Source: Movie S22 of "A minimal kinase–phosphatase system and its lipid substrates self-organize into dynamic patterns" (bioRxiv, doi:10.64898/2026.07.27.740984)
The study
The authors purify two Legionella enzymes, the PI 3-kinase MavQ and the PI 3-phosphatase SidP, and add them with ATP to artificial supported lipid bilayers containing their lipid substrate PI, to ask how the proteins and lipids distribute on the membrane over time. There are no cells.

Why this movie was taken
It examines the role of membrane geometry. The bilayer on the coverslip is divided by thin chromium barriers into separate patches that share the same solution above; one large rectangular patch is shown. Bilayer: 95% DOPC, 5% PI, plus 0.01% ATTO 647N PE (a fluorescent lipid). Proteins: 20 nM MavQ (25% mEGFP-tagged) and 1 µM SidP (unlabelled). ATP was added immediately before imaging. Spinning disk confocal, single panel. Orange is most likely MavQ and purple the labelled membrane lipid, as in the paper's other movies; the colours are not stated for this one. Printed clock 0 to 69 min, 70 frames, about 1 min apart. Scale bar 50 µm in the movie legend, but 20 µm for the matching figure, so uncertain.

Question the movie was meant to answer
How does the MavQ signal behave over time on a bounded membrane patch, in its interior and at its edges?

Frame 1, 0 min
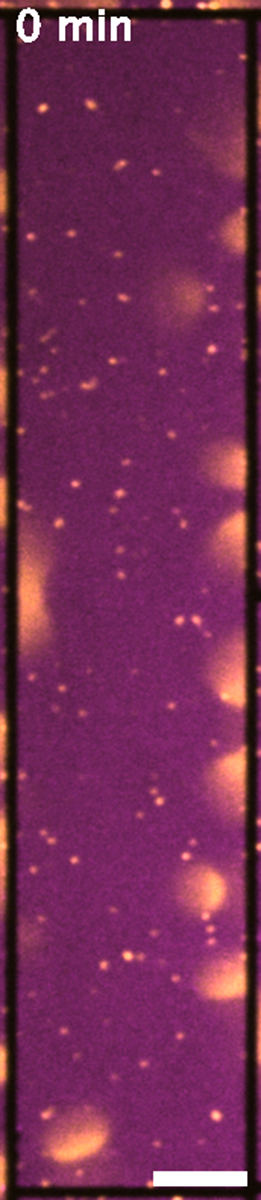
This is a stripped-down version of a Legionella lipid switch, rebuilt from two enzymes on a fluid bilayer. MavQ uses ATP to phosphorylate PI to PI3P, and SidP removes that phosphate, so the lipid can cycle as long as ATP lasts. In earlier work MavQ bound its own product, which gives positive feedback, and also associated with SidP, which could bring the opposing activity to the same place. Fast local activation with delayed removal can produce waves or oscillations. Chromium barriers stop lipids from diffusing between patches, while proteins can still exchange through the shared solution. The experiment therefore asks how a bounded lipid pool shapes the pattern.

The reaction is already patterned at clock 0: MavQ (taken as the protein signal) is concentrated in about ten domains on an otherwise MavQ-poor membrane. Most abut the long barriers, chiefly one side, with few in the interior, so edges may favour nucleation or hold domains. Several domains are lopsided, with one abrupt margin and one diffuse, which hints at a front and tail, though a single frame cannot show motion. The labelled lipid is fairly even between them, consistent with a continuous bilayer. The small puncta are probably adhered vesicles or protein clusters. PI3P itself is not labelled.

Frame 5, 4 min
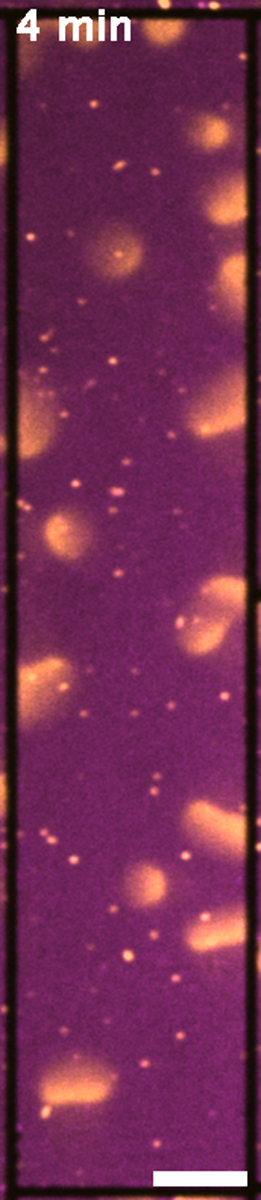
MavQ is still loading onto the membrane: its domains grow from about 6% to 10% of the patch and from about ten to about fifteen. They are self-sustaining travelling patches, migrating steadily while the puncta beside and beneath them mostly stay put, so a local reaction is moving rather than the whole membrane flowing. Their polarity is clear: the diffuse side leads and the abrupt margin trails, so the sharp edge in the first note is the rear. Probably MavQ builds up gradually ahead as PI3P accumulates, and SidP activity or local exhaustion of a binding partner then collapses the domain cooperatively at the back, though neither is labelled.

Domains also multiply. A long wall-bound domain splits within a minute into two that travel apart with their rears facing each other, and one of these later leaves the barrier. A domain on the opposite wall also divides, and new ones arise along the barriers, including the short end. Barriers therefore favour initiation without holding domains permanently. They are not required for growth: a faint interior domain breaks up by 1 min, then reappears as one round patch that brightens through 4 min. Two oppositely moving domains meet by 4 min and remain distinguishable.

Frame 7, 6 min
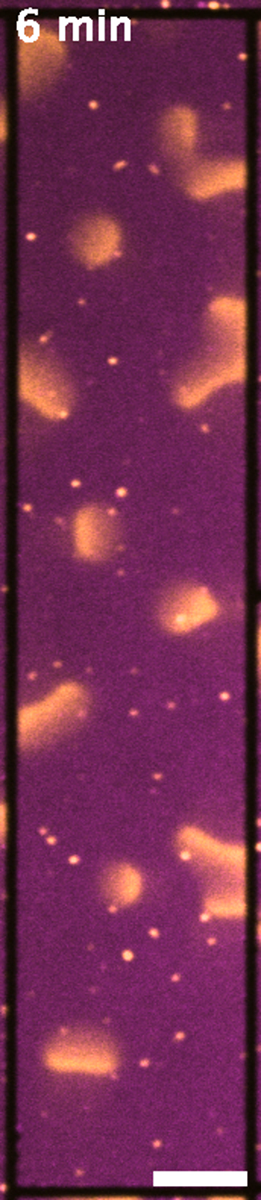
Colliding MavQ domains now fuse instead of cancelling out, which revises the last note's picture of the meeting pair as separate. That pair becomes one continuous band by 5 min and by 6 min a single compact domain that has left the barrier and sits just inside the patch, its abrupt margin facing the wall. Two more pairs travelling toward each other along the same barrier join by their diffuse leading sides, and a wall-bound domain touches an interior one.

Simple excitable waves usually annihilate on collision because each runs into the other's refractory wake. Here the active fronts meet first, so probably their PI3P-rich zones pool and keep recruiting MavQ, while the membrane behind both rears resists reactivation and leaves the interior as the way out. The barrier thus seems to guide domains into collisions that can release them inward.

Elsewhere, a corner domain expands while a small one on the adjoining short edge disappears, and isolated domains keep travelling diffuse side first.

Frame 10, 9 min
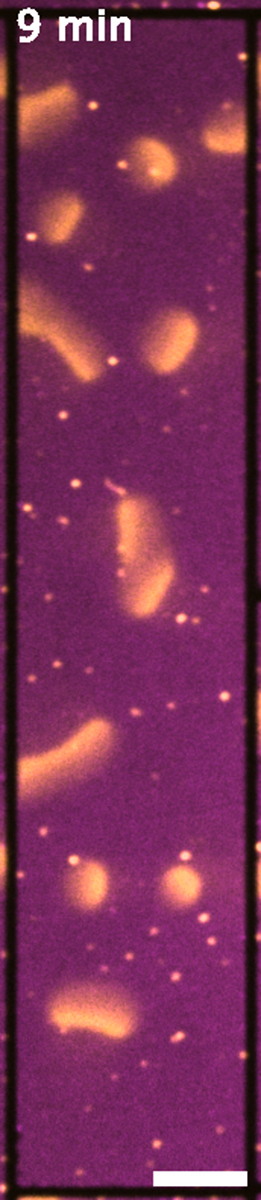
The barrier-to-interior route proposed last time now runs to completion. Both colliding pairs on the same long wall merge into one band by 7 min, and by 8 min each is a compact MavQ domain detached inside the patch. A barrier is not needed for fusion: two interior domains approach diffuse side first and join by 9 min, keeping their abrupt rears on opposite outer sides.

Fusion is not always lasting, which qualifies the last note. The wall-bound domain that touched an interior one is drawn into a thin bridge by 8 min and separates by 9 min, probably because SidP-driven removal overtakes MavQ recruitment at the narrow neck.

On the opposite wall, two bands moving apart lengthen into the interior, their wall ends running ahead of their free tips. Perhaps PI3P escapes sideways at a tip but not through the barrier, so activation advances faster there. The corner domain has left the short edge and is heading toward one of these bands.

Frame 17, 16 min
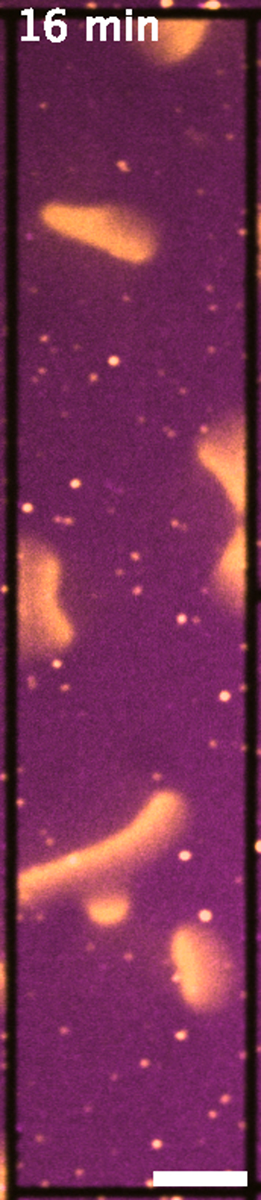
The MavQ domains are coarsening by repeated collisions, leaving about seven from eleven, but splitting keeps this from becoming a simple merger into larger areas. Near one short end, the former corner domain, now a wall band, joins a domain reaching the same wall and an interior one to form an arch by 12 min, leaving a compact round domain by 14 min. The band below first absorbs one of the domains released earlier from the opposite wall, then fuses with that round domain and leaves the wall by 15–16 min. A domain climbing the opposite wall rounds the corner onto the short barrier without dividing.

The interior fusion in the last note was temporary: by 11 min it had divided into halves moving toward opposite walls. At one wall the arriving domain spreads along the barrier, then narrows to a neck by 16 min. Probably its front cannot go forward, so MavQ recruitment continues sideways while the SidP-dominated rear catches up in the middle. That could explain the earlier wall-bound division.

Splitting also follows a collision in the interior: the bar travelling from the far short end absorbs the other released domain by 13 min, and the resulting arc divides by 15–16 min. A small neighbouring domain shrinks by 12 min and is gone by 14, perhaps too small to retain its PI3P against diffusion.

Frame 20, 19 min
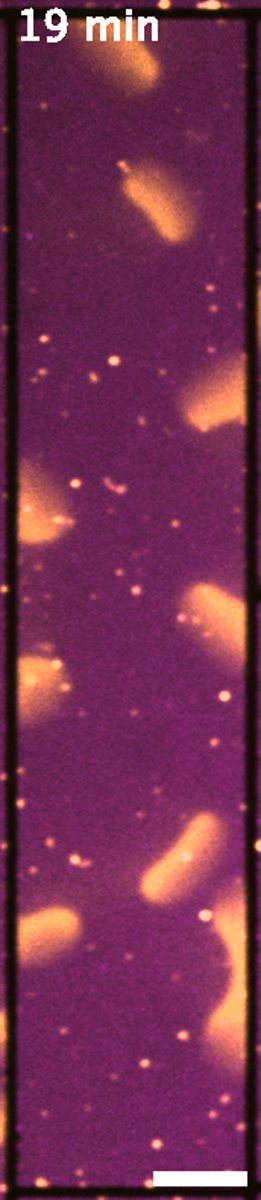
The MavQ pattern is now multiplying rather than coarsening: domains rise from seven to nine, so the decline in the last note was temporary. The neck proposed there as a division step breaks by 17 min, and the two halves move apart along the wall, rears facing. A domain on the opposite wall thins in the middle and divides by 18 min. A third reaches a wall by 18 min and is necking by 19. Because barriers block lipid escape, each arrival probably acts like a collision with its mirror image: forward advance stops, the rear catches up in the middle, and activity survives only sideways.

A real collision has the same logic. A small domain meets the long band front to front and fuses by 17 min, but by 18 min the band is cut at that spot. Probably SidP-dominated rears close in from both sides, leaving no fresh membrane ahead. The unopposed flanks survive as two domains that keep advancing.

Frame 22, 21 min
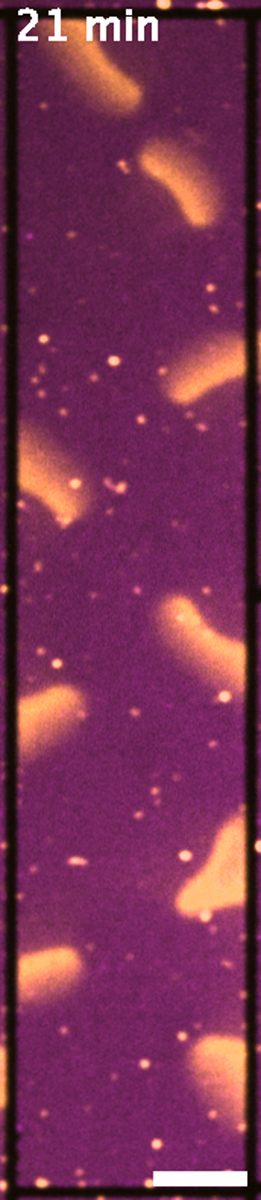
The MavQ pattern is balancing division against fusion, so the count stays at nine. The neck left by the last wall arrival breaks by 20 min, and its halves travel apart along the barrier, as in earlier wall divisions. One half immediately meets an interior domain heading for the same wall. Their leading zones overlap at 20 min as an intermediate haze of MavQ, and by 21 min the membrane between them and the barrier has filled to one broad triangular domain, abrupt on its two outer sides. Probably PI3P from both fronts accumulates in this pocket because the wall blocks its escape, driving cooperative MavQ recruitment before SidP-dominated rears arrive.

Elsewhere, wall-attached bands stretch inward with their free tips lagging. The isolated interior domain now bows forward in the middle, with both ends behind. That strengthens the idea that PI3P leaks sideways at free tips and slows activation there, although slower MavQ recruitment at curved fronts for another reason remains possible.

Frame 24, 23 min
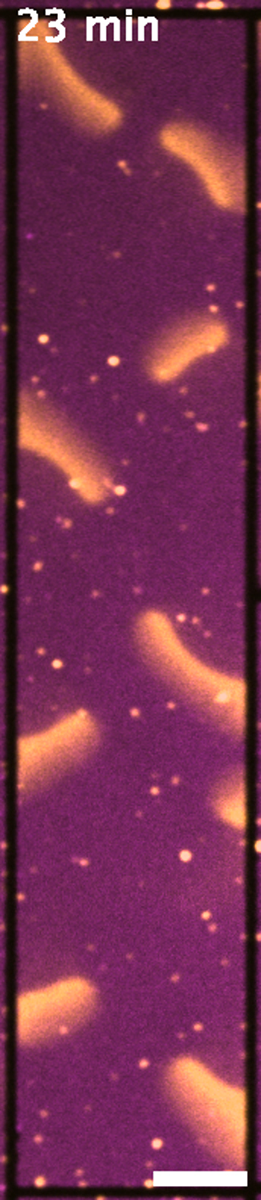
The large triangular MavQ domain proves to be a transient product of collision. By 22 min it has collapsed to a strip along the barrier, and by 23 min only a small domain remains, moving along the wall with its abrupt rear behind it. Probably SidP-driven removal caught up from both outer sides once the trapped fronts ran out of fresh membrane, leaving forward travel along the wall as the only exit. Earlier wall fusions released domains inward, so a collision's outcome probably depends on the angle of the two rears. The survivor now heads toward an oncoming wall band.

Elsewhere, another band narrows at its wall end and detaches by 23 min without any collision, so fusion is not required for release; perhaps membrane beside the barrier was still recovering. The bowed interior domain meanwhile sends its diffuse leading zone to the wall, starting a new contact. Most wall-attached bands keep lengthening inward, and the count stays at nine.

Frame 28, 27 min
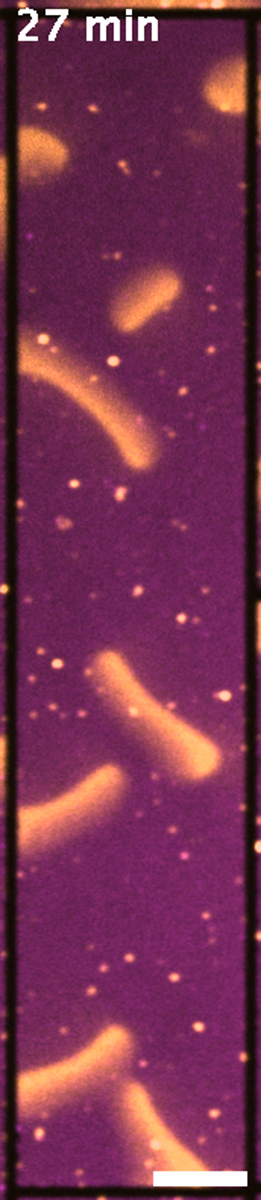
Angled contact with a wall now proves to be a one-way turn rather than a division. Near one short end, two slanted MavQ bands fill the wedge between themselves and opposite long walls, then collapse to one small domain each by 26–27 min, which travels along its wall in opposite directions. This repeats the earlier triangular collapse without a second domain, supporting the mirror-collision idea: probably a tilted front traps PI3P in a closing pocket, and only the open side escapes the SidP-dominated rear.

The small survivor of that earlier collapse meets the oncoming wall band front to front. They join by 25 min, and by 27 min a single band has left the wall, its joined end thickened. Here the unobstructed membrane lay inward, consistent with rear geometry setting the exit.

Fusion brings the count to eight. Another band rounds a corner, its attachment passing to the short barrier, while the isolated interior domain shortens, perhaps through PI3P loss at both tips.

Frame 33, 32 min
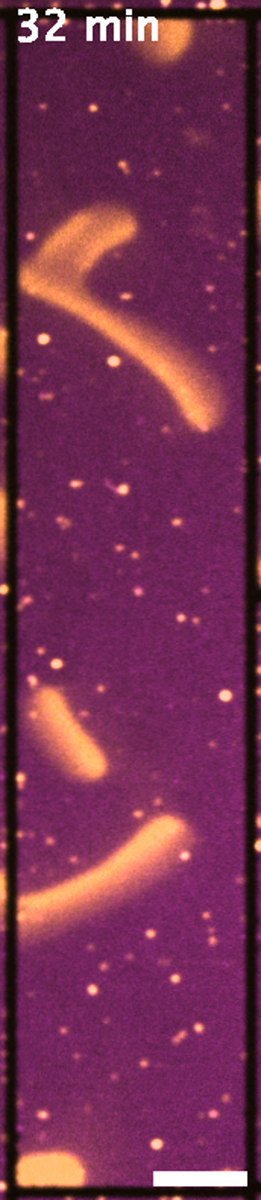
MavQ domains merge faster than they divide, taking the count from eight to five. The clearest case is in a corner: a band on the long wall and one on the short barrier join tip to tip by 28 min, enclosing a pocket ahead of both fronts. MavQ fills that pocket by 30–31 min, and the block shrinks by 32. Probably barrier-trapped PI3P speeds recruitment, while SidP-dominated rears close in from both open sides, leaving no exit.

A similar trap forms where a domain moving down the opposite end of the wall, the small interior domain and an oncoming wall band converge. MavQ haze bridges the first two by 31 min, and all three are joined by 32.

Mid-patch, the interior band and a wall band link by 29 min but part by 31, the wall band keeping the thickened end. Perhaps the interior band's lower stretch met the other's recovering wake and collapsed. Another wall domain rounds a corner undivided.

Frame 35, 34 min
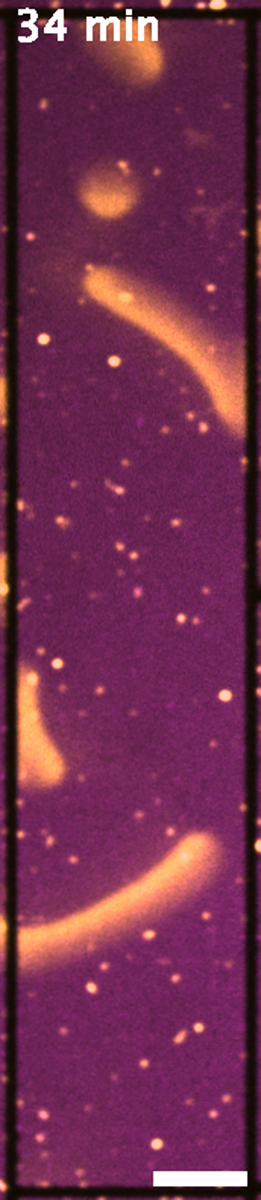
Trapped MavQ domains now die out, as the last note predicted. With no open membrane ahead, the corner block shrinks to a faint remnant in the corner by 33 min and is gone by 34. Probably MavQ recruitment stopped gaining new substrate there while SidP-driven PI3P removal closed in from the open sides.

The triple junction fails the same way, but only at its centre. At 33 min it has come off the wall as a filled triangle, abrupt on all sides, necking toward its upper arm. By 34 only haze remains, leaving two survivors where fronts still faced fresh membrane: a small round domain, abrupt below and diffuse toward the short end, and the long band, now spreading along the opposite wall. One loss and one split keep the count at five.

The interior domain reaches its wall at a slant and fills the wedge on its open side, so another one-way turn seems likely. Probably the wall band, still advancing toward the vacated corner, will then have a follower.

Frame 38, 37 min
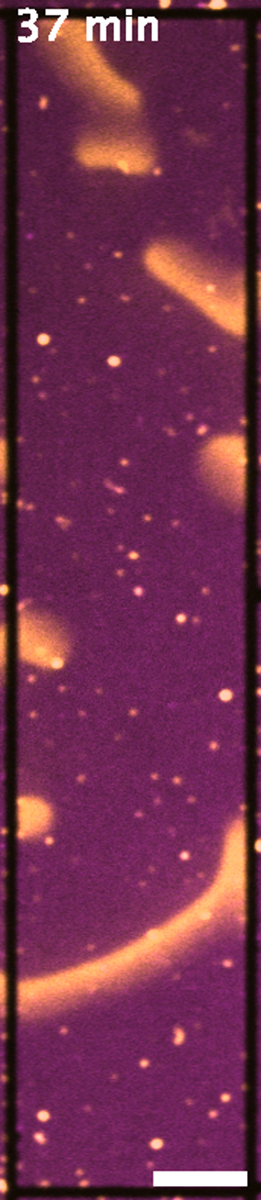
Wall arrivals are dividing the MavQ domains again, raising the count from five to seven. The long band spreads along its wall by 35 min and is cut by 36, leaving a large slanted band travelling toward the short end and a small domain going the opposite way. The opposite-wall domain also divides by 35 min, correcting my forecast of a one-way turn: a slant can bias the outcome without always closing one exit. Its upper half climbs the wall with a diffuse front; its lower half follows the big lower band but keeps shrinking, perhaps because PI or SidP has not recovered in that band's wake.

The big lower band now spans the patch: its free tip reaches the opposite wall by 36 min and spreads along it by 37.

Near the short end, the small round domain widens into a bar as it advances, so free tips need not lose ground; sideways recruitment can outpace PI3P loss. MavQ haze now links it to the neighbouring domain.

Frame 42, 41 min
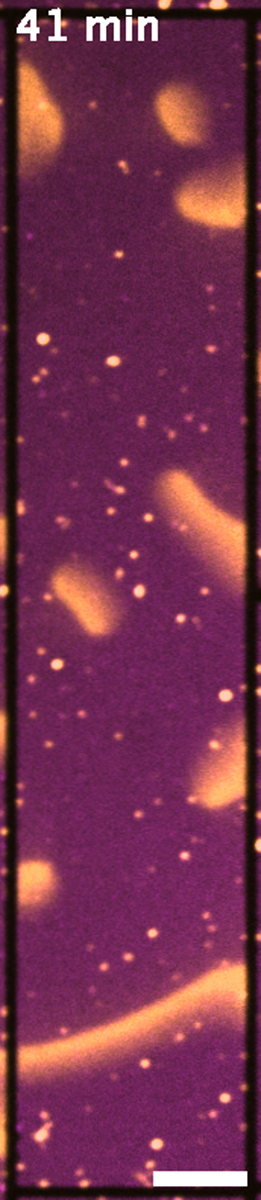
The MavQ domains go through another collision-and-exchange cycle, and the count rises to eight. Near the short end, the haze noted last time becomes fusion by 38 min. The joined domain necks at 39 and is cut by 40, leaving one part spreading down the long wall and a small round one heading toward the opposite wall. Probably the SidP-dominated rears met where the fronts had spent the fresh membrane, so only the sideways exits survived.

The large spanning band necks at its wall end by 38 min and completes the split by 39. The shed fragment climbs the wall, diffuse side first, and enlarges. The band's remaining wall end is thick, with haze ahead of it, and advances faster than the opposite end, so the band straightens. The opposite end, also on a wall, only keeps pace with the band's middle, so wall contact alone does not speed a front. This fits PI3P trapped in the narrow pocket between front and barrier.

Another wall domain detaches by 39 min without a collision and heads for an oncoming wall band. The small follower stops shrinking, so last time's lasting wake inhibition now looks less likely, or the membrane has since recovered.

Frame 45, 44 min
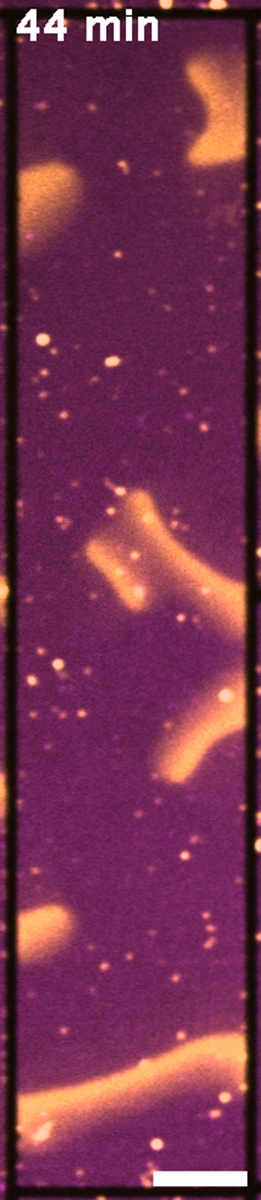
The MavQ domains shift from dividing back to converging, and one fusion takes the count from eight to seven. Near the short end, the small round domain reaches the opposite wall just as a wall domain climbs toward it. They touch at 42 min, are one body by 43, and by 44 fill the pocket against the barrier, abrupt on the interior side. This repeats the earlier wedge filling: probably PI3P trapped between two fronts and the wall drives rapid MavQ recruitment, while SidP-dominated rears follow.

Mid-patch, the detached interior domain and the wall band close front to front. By 44 min MavQ haze fills the gap along most of the length where they face each other, while the two bright rears remain distinct, suggesting that their PI3P zones have begun to overlap across the whole contact. The same band's wall end also approaches a lengthening band climbing the wall.

The small follower behind the spanning band now grows inward, so that band's wake can support activation again. The spanning band keeps straightening as it nears the short barrier, passing over stationary puncta.

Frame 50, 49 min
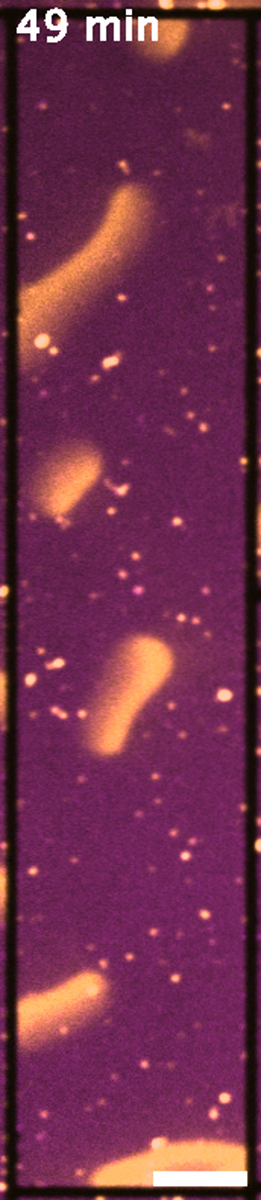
Several converging MavQ fronts now complete their collisions, reducing the domains from seven to six. Mid-patch, the interior domain fuses with the wall band by 45 min, then the band is cut by 46, probably because SidP-dominated rears meet where no fresh membrane remains. A small flank survives, diffuse side facing the upper long-wall band that is advancing toward it.

The same wall band also joins the one climbing toward it, forming a V with its tip on the barrier. MavQ fills the crook, and the tip comes off the wall by 47 min, abrupt behind. By 49 it is a bar with one thickened end, travelling into the interior, repeating the earlier inward release.

The filled wedge near the opposite end shrinks into the corner, then escapes along the short barrier, so one open side is enough to survive. The spanning band has none: its leading end reaches the other corner and disappears, leaving a strip along the short barrier that may be dying.

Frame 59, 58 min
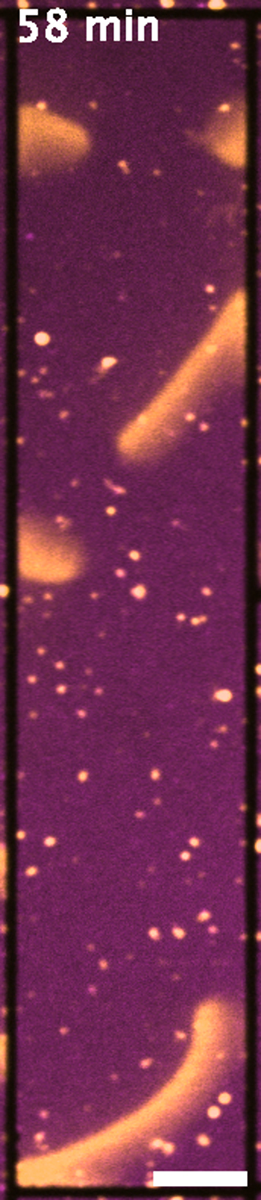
The MavQ domains run through death, fusion, turning and division, ending at five from six with no obvious loss of MavQ signal, so ATP is probably not yet limiting. The strip on the short barrier dies by 52 min, as suspected: with no fresh membrane ahead, SidP-driven PI3P removal probably overtakes recruitment.

The small flank spreads onto the wall, and its haze meets the long band's wall end at 52 min. They are one thickened end by 54, then leave the wall by 55, repeating inward release. The band's other tip has meanwhile lengthened to the opposite wall. It spreads there by 56 and is cut by 58, its two parts moving apart.

The slanted interior bar turns one way: its lower part collapses against the wall by 56, leaving a domain travelling along it from the wedge's open side. The short-barrier domain rounds its corner undivided.

The lowest band nearly spans the patch behind its predecessor, so that swept membrane has recovered excitability.

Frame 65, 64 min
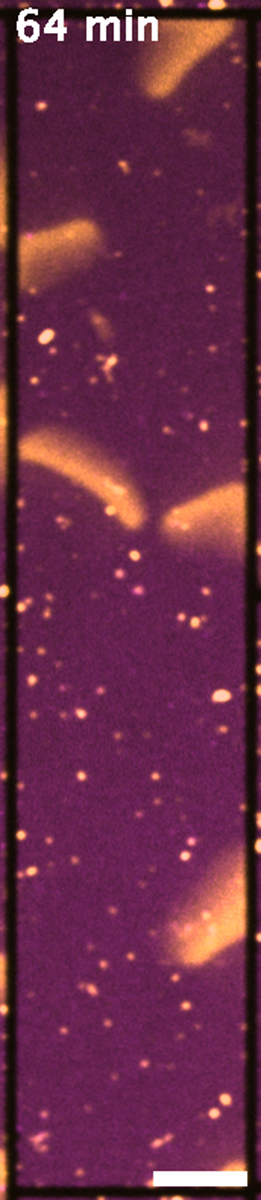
The lowest MavQ band repeats its predecessor's wall division and dead end, so patch geometry can steer successive waves the same way. Its free tip reaches the opposite wall by 60 min, fills the contact and is cut by 61. The shed domain climbs the wall diffuse side first and enlarges, while the main part closes into the corner and is almost gone by 64, probably because SidP-driven PI3P removal catches a front with no fresh membrane left.

Mid-patch, two wall bands moving in opposite directions come tip to tip but stay separated by a narrow MavQ-poor gap through 64. Their diffuse fronts face past each other, so probably their PI3P zones overlap too little to fuse, and each may meet membrane still recovering behind the other. The descending band's wall end starts well behind its free tip but travels faster and has nearly drawn level by 64, its haze filling the pocket against the barrier, again fitting PI3P retention there.

Near the other short end, a lengthening band rounds the corner undivided. The count rises to six, then falls towards five as the corner remnant fades.

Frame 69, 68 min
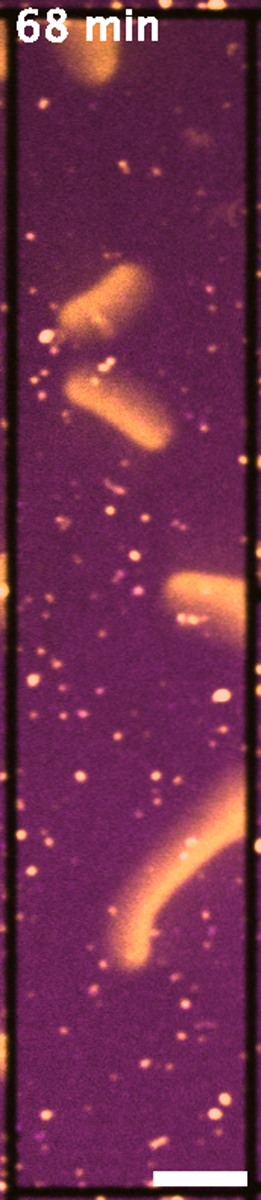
MavQ bands can steer themselves off the barrier without a collision. On one long wall, two bands approach each other with their wall ends ahead, so their diffuse fronts already tilt toward the interior. The ascending band detaches by 65 min and the descending one by 66, each with a closed, abrupt rear toward the wall. Probably PI3P retention first speeds the wall end, and the tilted front then carries it inward while SidP-driven removal clears the membrane behind. Incomplete recovery along that stretch of wall could also contribute. The two now converge with their wall-side ends nearest, but have not fused by 68 min.

The tip-to-tip pair pass and separate, confirming a near miss. The descending band's wall end has overtaken its free tip, so it may be next to detach.

The lowest band lengthens into the interior as its tip spreads sideways, while the short-barrier domain moves toward the next corner. The trapped remnant is gone by 65 min, leaving five active domains.

